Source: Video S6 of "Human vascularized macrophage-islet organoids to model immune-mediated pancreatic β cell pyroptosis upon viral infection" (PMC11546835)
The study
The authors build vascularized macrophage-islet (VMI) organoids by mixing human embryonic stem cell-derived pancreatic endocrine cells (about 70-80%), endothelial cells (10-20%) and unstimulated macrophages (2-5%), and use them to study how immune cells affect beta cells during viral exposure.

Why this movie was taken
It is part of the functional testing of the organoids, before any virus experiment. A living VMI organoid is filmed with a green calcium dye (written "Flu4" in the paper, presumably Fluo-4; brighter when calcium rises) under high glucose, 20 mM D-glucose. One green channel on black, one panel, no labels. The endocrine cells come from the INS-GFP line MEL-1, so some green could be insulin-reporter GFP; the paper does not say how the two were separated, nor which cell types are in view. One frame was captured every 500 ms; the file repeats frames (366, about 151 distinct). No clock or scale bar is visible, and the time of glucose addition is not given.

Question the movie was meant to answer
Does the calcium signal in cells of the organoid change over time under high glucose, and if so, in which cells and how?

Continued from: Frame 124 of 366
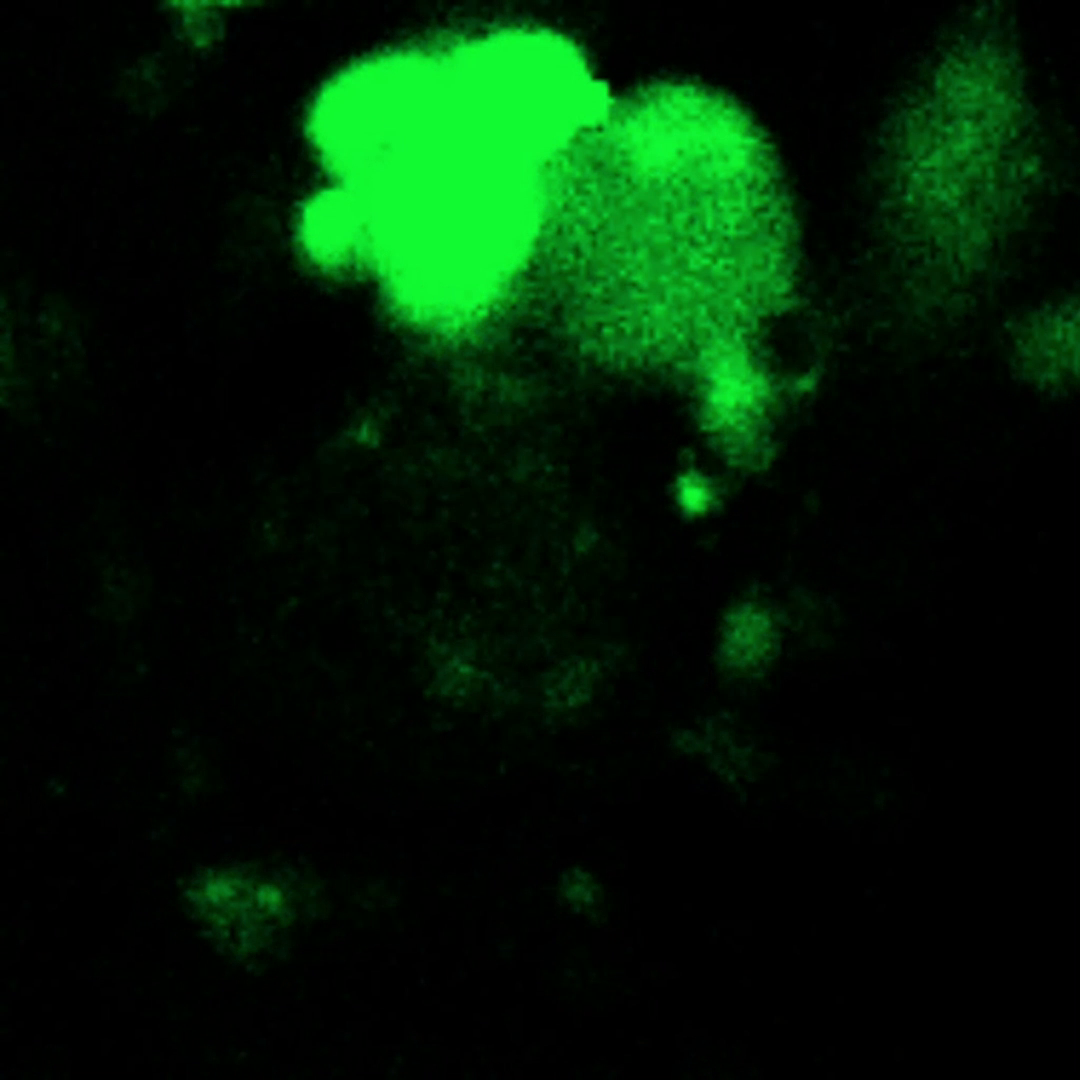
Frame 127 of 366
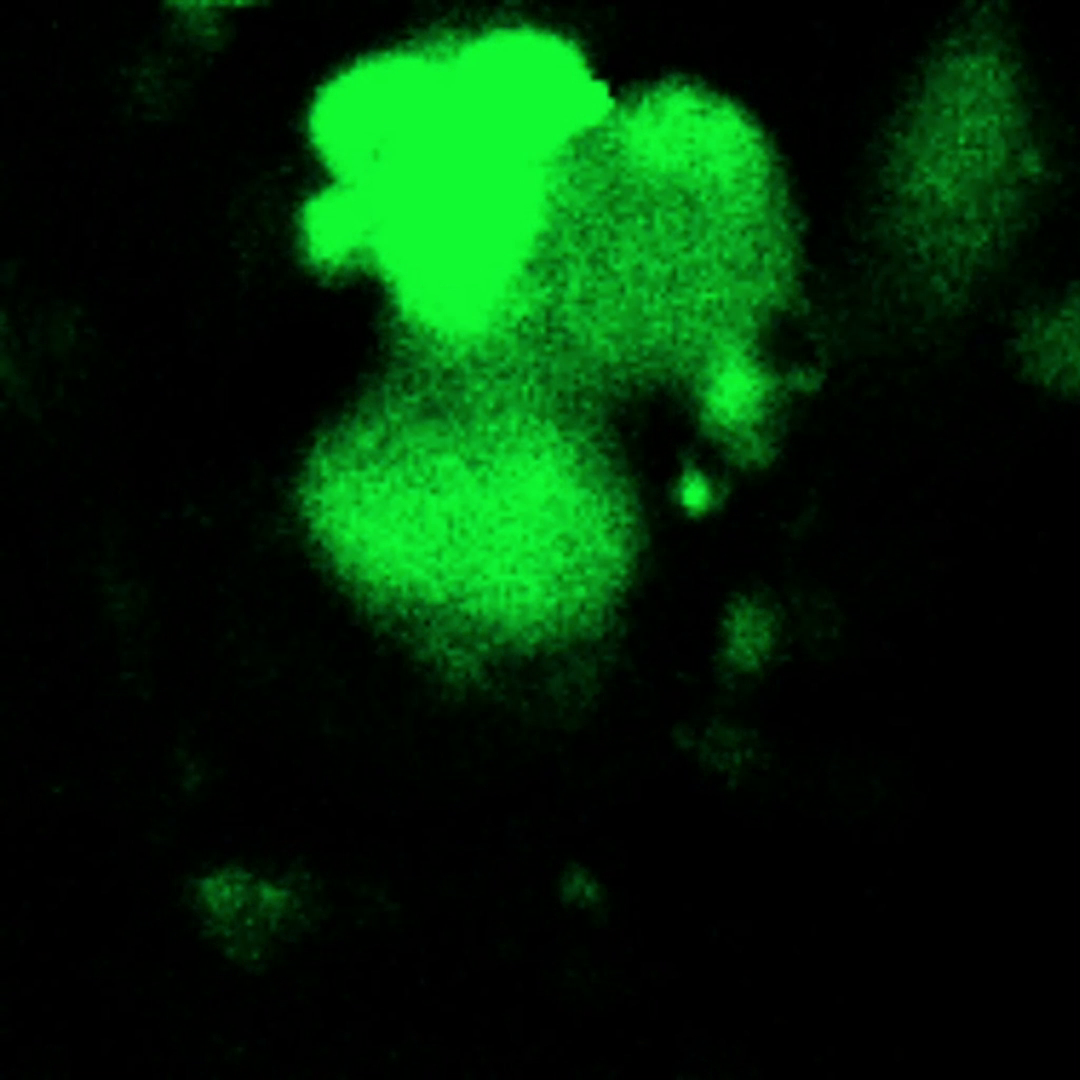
The cell, or joined group, that pulsed earlier is firing again: its calcium jumps from near rest to high within 0.5 s, about 4 s after the first rise. The same region fills inside much the same borders, which strongly favours a repeating calcium transient over a cell drifting into focus, despite slight shifts in the cluster's edges. Most of it is still below the recording's ceiling, so this is either a rise in progress or a smaller pulse than the first.

Repetition means the cell recovered its ability to fire. Bursts of voltage-gated calcium entry could do this, with potassium channels ending each burst; so could repeated IP3-driven release from the ER. A steep rise with slower recovery fits both. Random IP3-driven spikes in astrocytes are usually tens of seconds apart (PMC2917103), so a 4 s gap leans weakly toward electrical bursts.

The linking zone brightens again in step, but the rounded body's main part and the elongated dim cell do not clearly follow, so the activity still looks local. Two pulses suggest repetition but do not establish a regular rhythm, a beta-cell identity or glucose dependence.

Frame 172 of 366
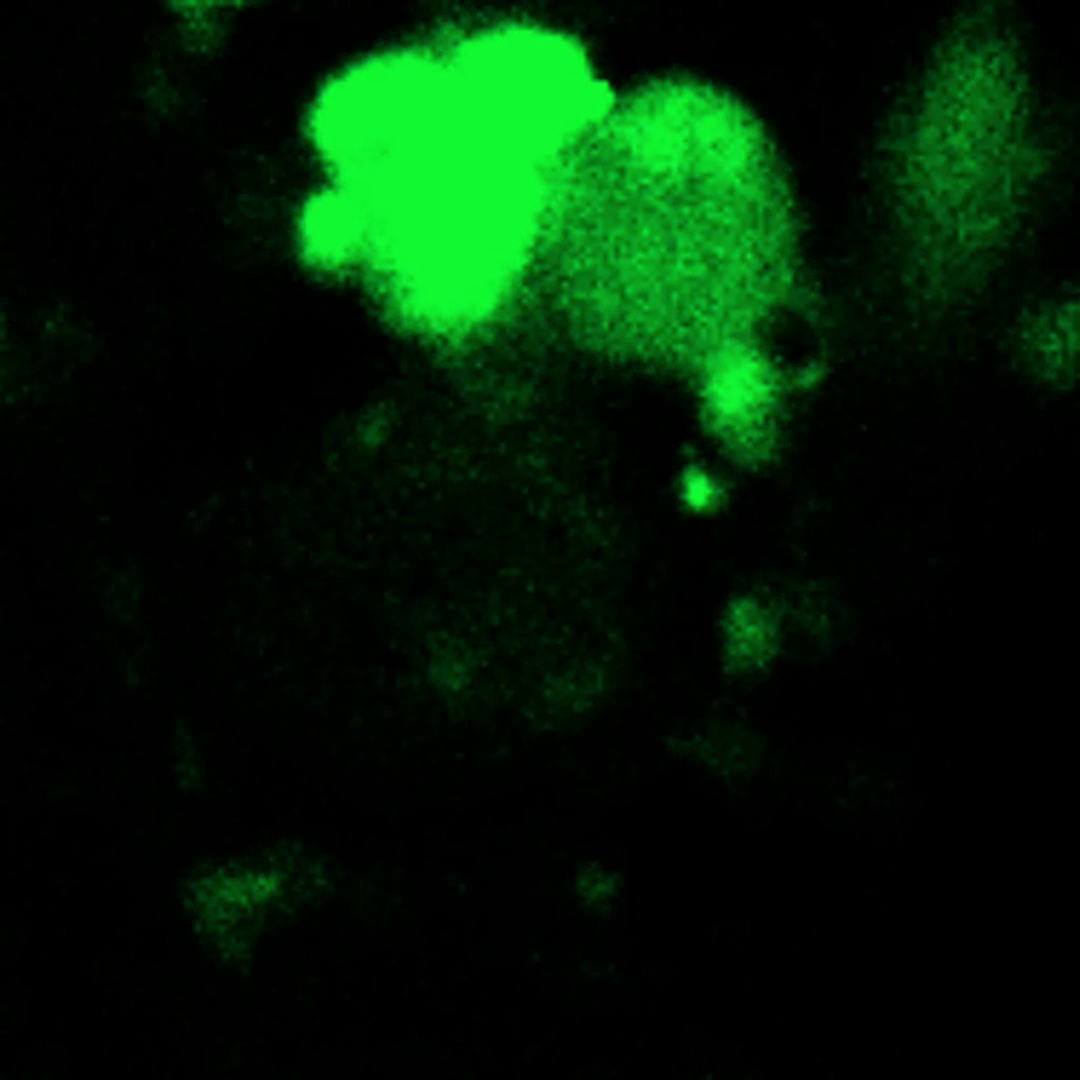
The pulsing cell, or joined group, has cleared its second calcium rise and returned to rest. Its signal is already lower 0.5 s after the rise, less than half by 1 s, a faint haze by 1.5 s and near background by about 2 s, leaving the same specks. Because it falls without reaching the ceiling, this looks like a smaller or briefer pulse than the first, although a peak between images could be missed. The return to a similar floor means little calcium was left over, so pumps and exchangers are probably keeping pace, which fits a healthy cell.

About 0.5 s after the rise, the part of the linking zone nearest the cluster is slightly brighter while the main body is already dimming, and the zone as a whole clears more slowly. Calcium may reach it late, by diffusion or through a coupled neighbour; a small focus change could also explain this.

The rounded body and the elongated dim cell show no matching pulse, so neither visibly joins in. About 3.5 s after the second rise, close to the first interval, no third pulse has started, so a regular rhythm remains unproven.

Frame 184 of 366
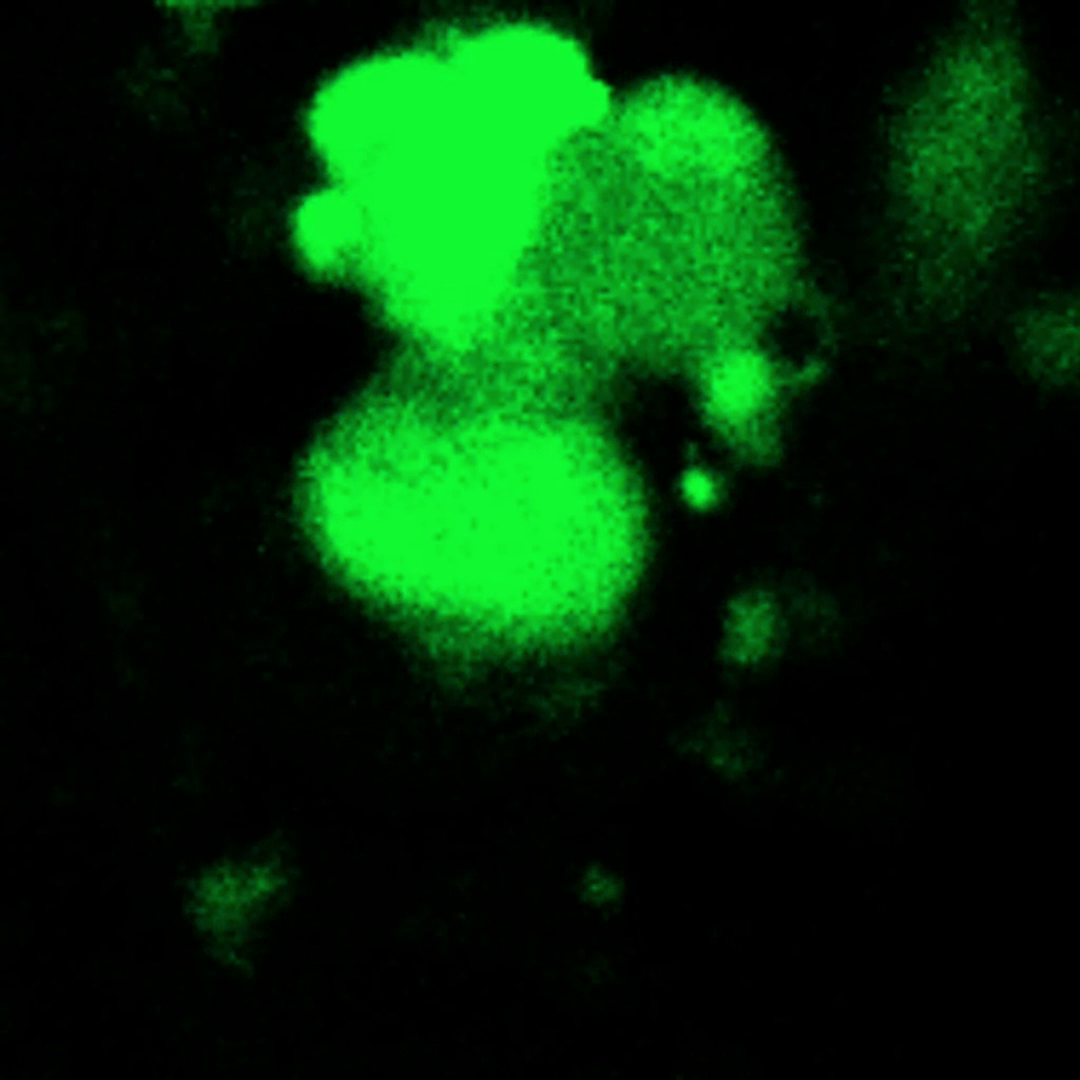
The pulsing cell, or joined group, has fired a third calcium pulse and is starting to recover. Calcium goes from near rest to mostly the recording's ceiling within 0.5 s, then within another 0.5 s the upper part and rim dim and turn grainy while the core stays bright. Thinner or less calcium-rich edges would leave saturation first, so this need not mean clearance starts there.

This rise comes about 4 s after the second, matching the 4 s before it, so the activity now looks roughly rhythmic. Such spacing probably reflects recovery between firings: potassium-channel-limited electrical bursts, or ER refilling and IP3-receptor recovery.

The linking zone is already bright with the main body and fades alongside it, so the late arrival suggested last time is not repeated here. The rounded body's main part and the elongated dim cell stay near their earlier levels, so synchrony across the organoid is still not seen. Without a low-glucose comparison, glucose dependence is untested.

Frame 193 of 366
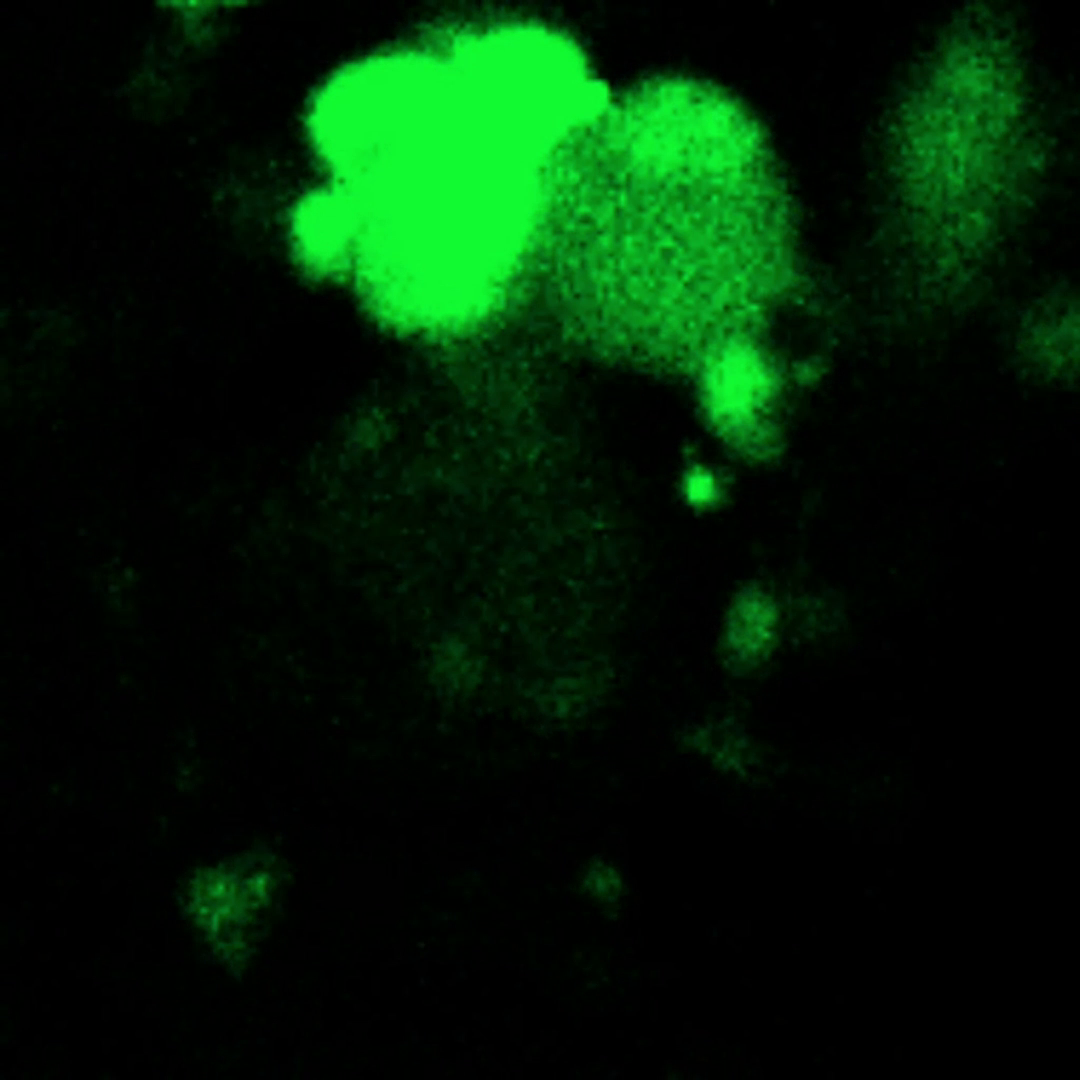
The pulsing cell, or joined group, is ending its third pulse by clearing calcium quickly. In about 1 s it falls from mostly saturated to a dim, grainy signal, and then to a faint haze in which the resting specks show again. The fall is quicker than after the first pulse, when a clear signal still remained 1 s after dimming began. Influx or store release has probably shut off sharply, leaving pumps and exchangers to work against little further entry. A third return to nearly the same floor shows that the cell still restores low calcium after each firing.

The linking zone dims with it, keeping a trace of glow, so it still follows this cell's pulses or carries their blur. The saturated cluster's lower edge becomes rounder, probably from slight movement or a focus shift. The rounded body changes little and the elongated dim cell stays steady, so no following wave is visible.

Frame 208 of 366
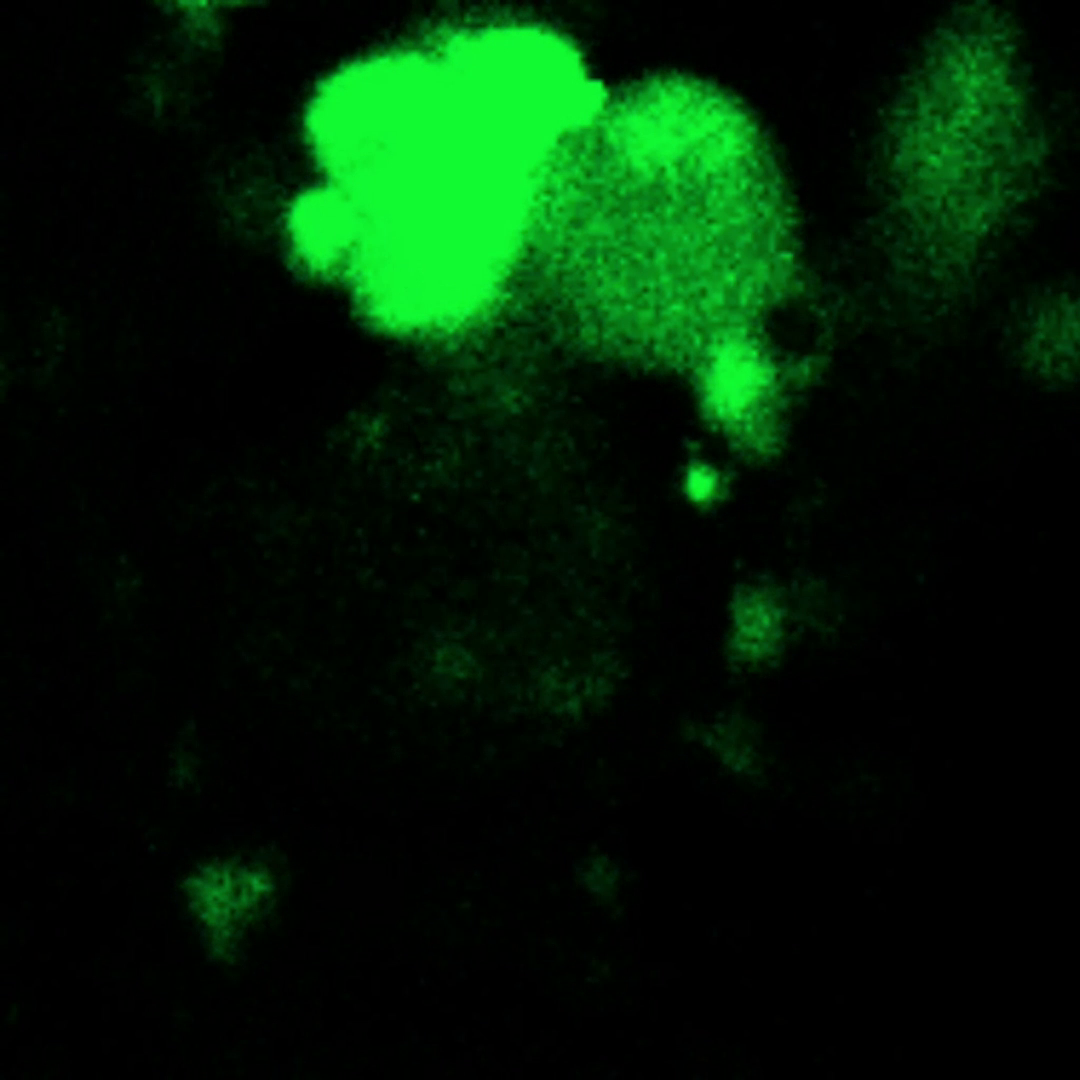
The cell, or joined group, that pulsed is finishing its third recovery, clearing the last of the raised calcium. Its faint haze thins within about 0.5 s until little but the resting specks remains, and the linking zone fades with it. The whole pulse lasted about 2 s, close to the second but shorter than the first at about 3.5 s.

Three pulses, each returning to nearly the same floor, suggest a repeatable cycle of calcium release or entry followed by pumping. The shorter later pulses could mean briefer entry or release, or faster clearance once pumps have been stimulated by calcium. The cell is probably now in its recovery phase: potassium channels holding the membrane quiet, or the ER refilling.

No fourth pulse has begun about 2.5 s after the third rise, which is expected if the 4 s spacing holds. The rounded body and elongated dim cell stay steady, so no delayed response to the third pulse is seen in them.

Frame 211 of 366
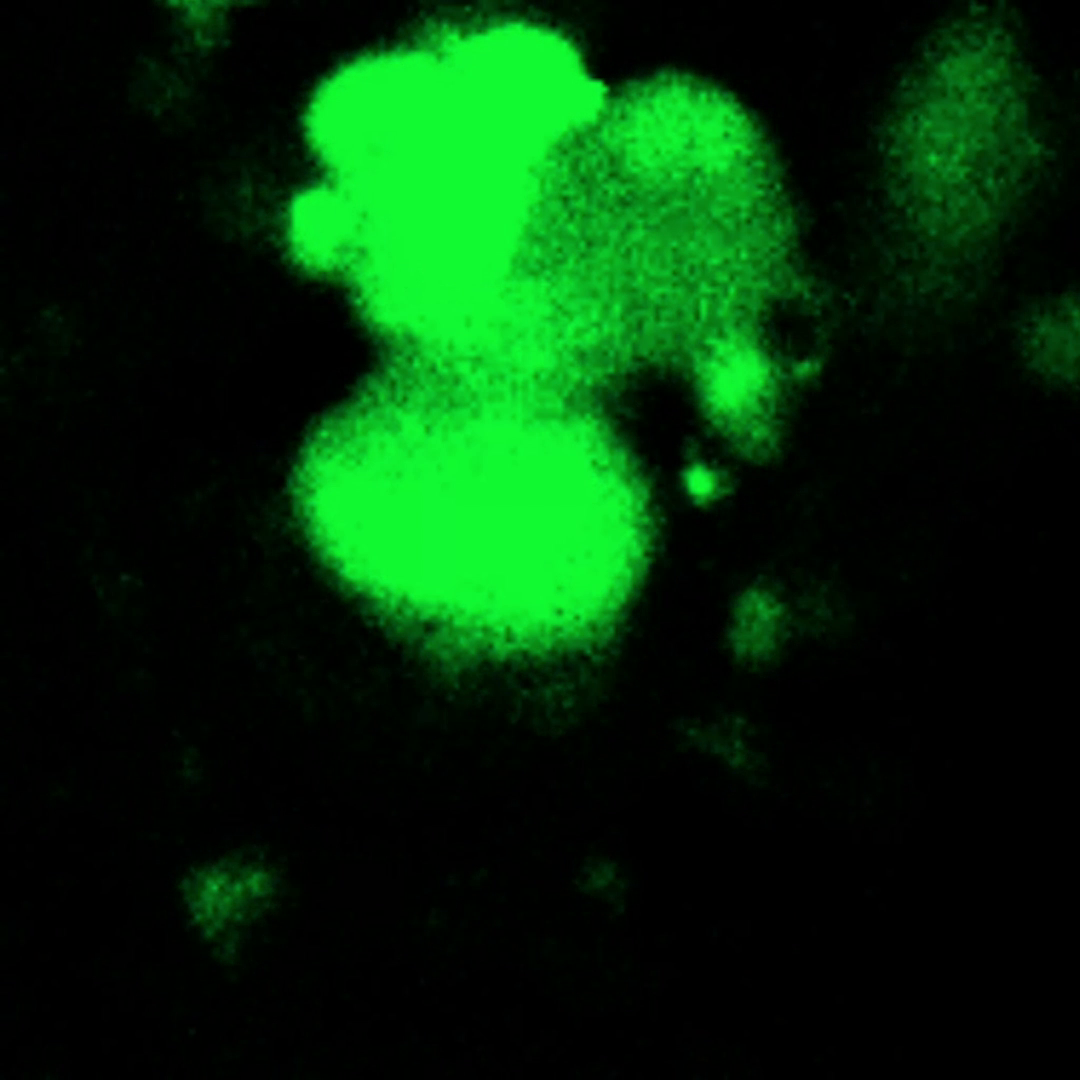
The cell, or joined group, that pulsed has fired a fourth time, its calcium rising from near rest to the recording's ceiling across most of its body within 0.5 s. It fired within about 1 s of finishing its third recovery, roughly 3 s after the third rise. The two earlier gaps were about 4 s, so the activity is repetitive but may be only loosely timed; with one image every 0.5 s, the difference is just two sampling steps. Variable spacing could come from chance in channel opening or ER calcium release, or from a change in drive to the cell. A near-full rise so soon suggests that its channels or stores had already largely recovered, although clipping hides the true peak.

The linking zone and the adjoining base of the rounded body brighten too, through coupling, continuous cytoplasm or blur. The rounded body's main part and the elongated dim cell stay near their earlier levels, so the pulse again looks local. Identity and glucose dependence remain untested.

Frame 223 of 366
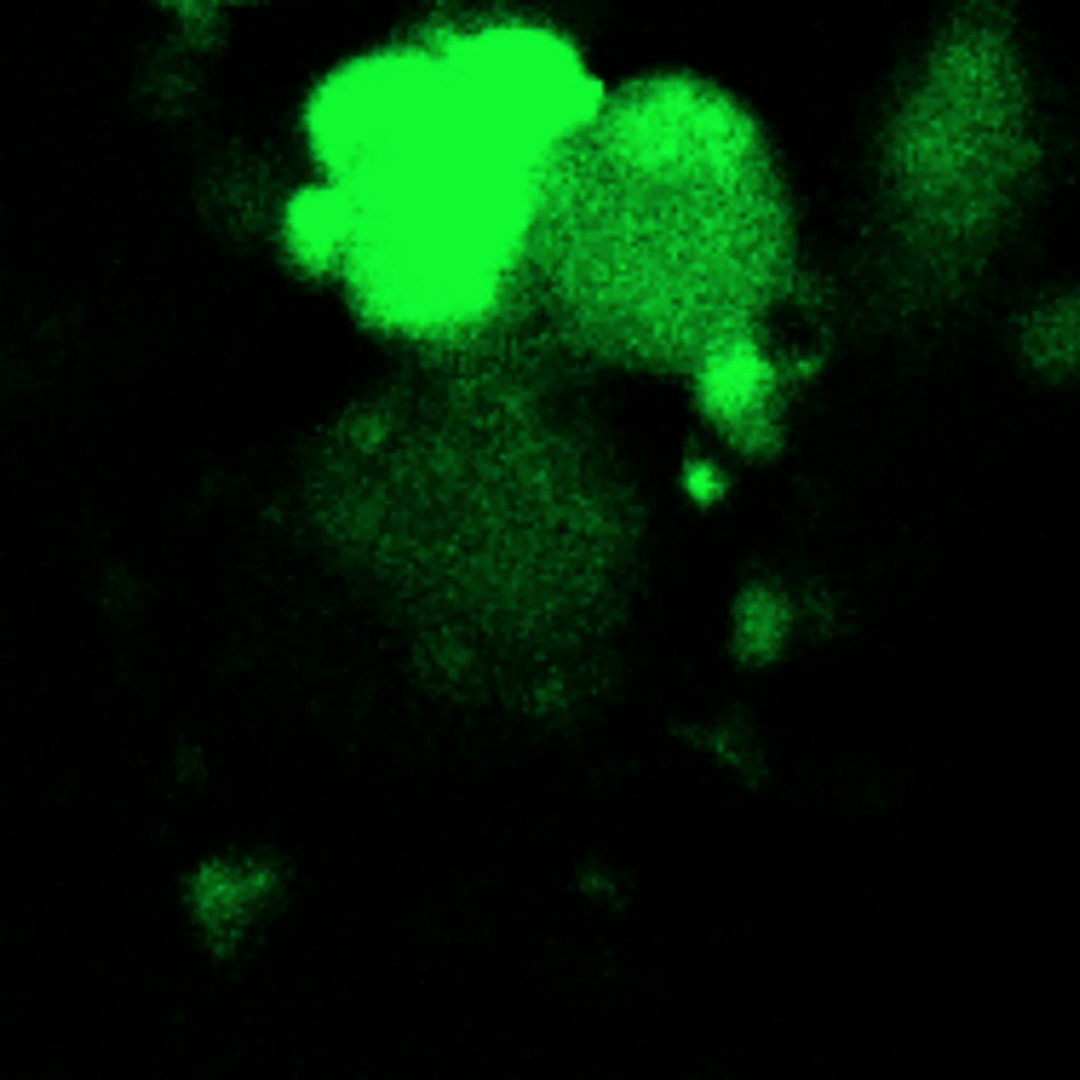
The pulsing cell, or joined group, is ending its fourth firing and has cleared most of the added calcium within about 1 s. It goes from mostly saturated to bright but grainy, then to a faint haze in which the resting specks reappear. Influx or store release has probably ended, leaving pumps and exchangers to restore low calcium. The steepest fall, over the last 0.5 s, is sampled too coarsely to show its shape.

As in the third pulse, the part nearest the linking zone and the rim dim before the core. That repeat points to a fixed feature, probably a thinner or less dye-rich edge, though stronger local clearance could look the same.

The linking zone fades too, and a dark notch reopens between the cluster and the base of the rounded body, so the extra glow there belonged to the pulse or its blur. The rounded body stays intermediate; its slightly more even signal comes with small outline shifts, so it is not clear evidence of a calcium response.

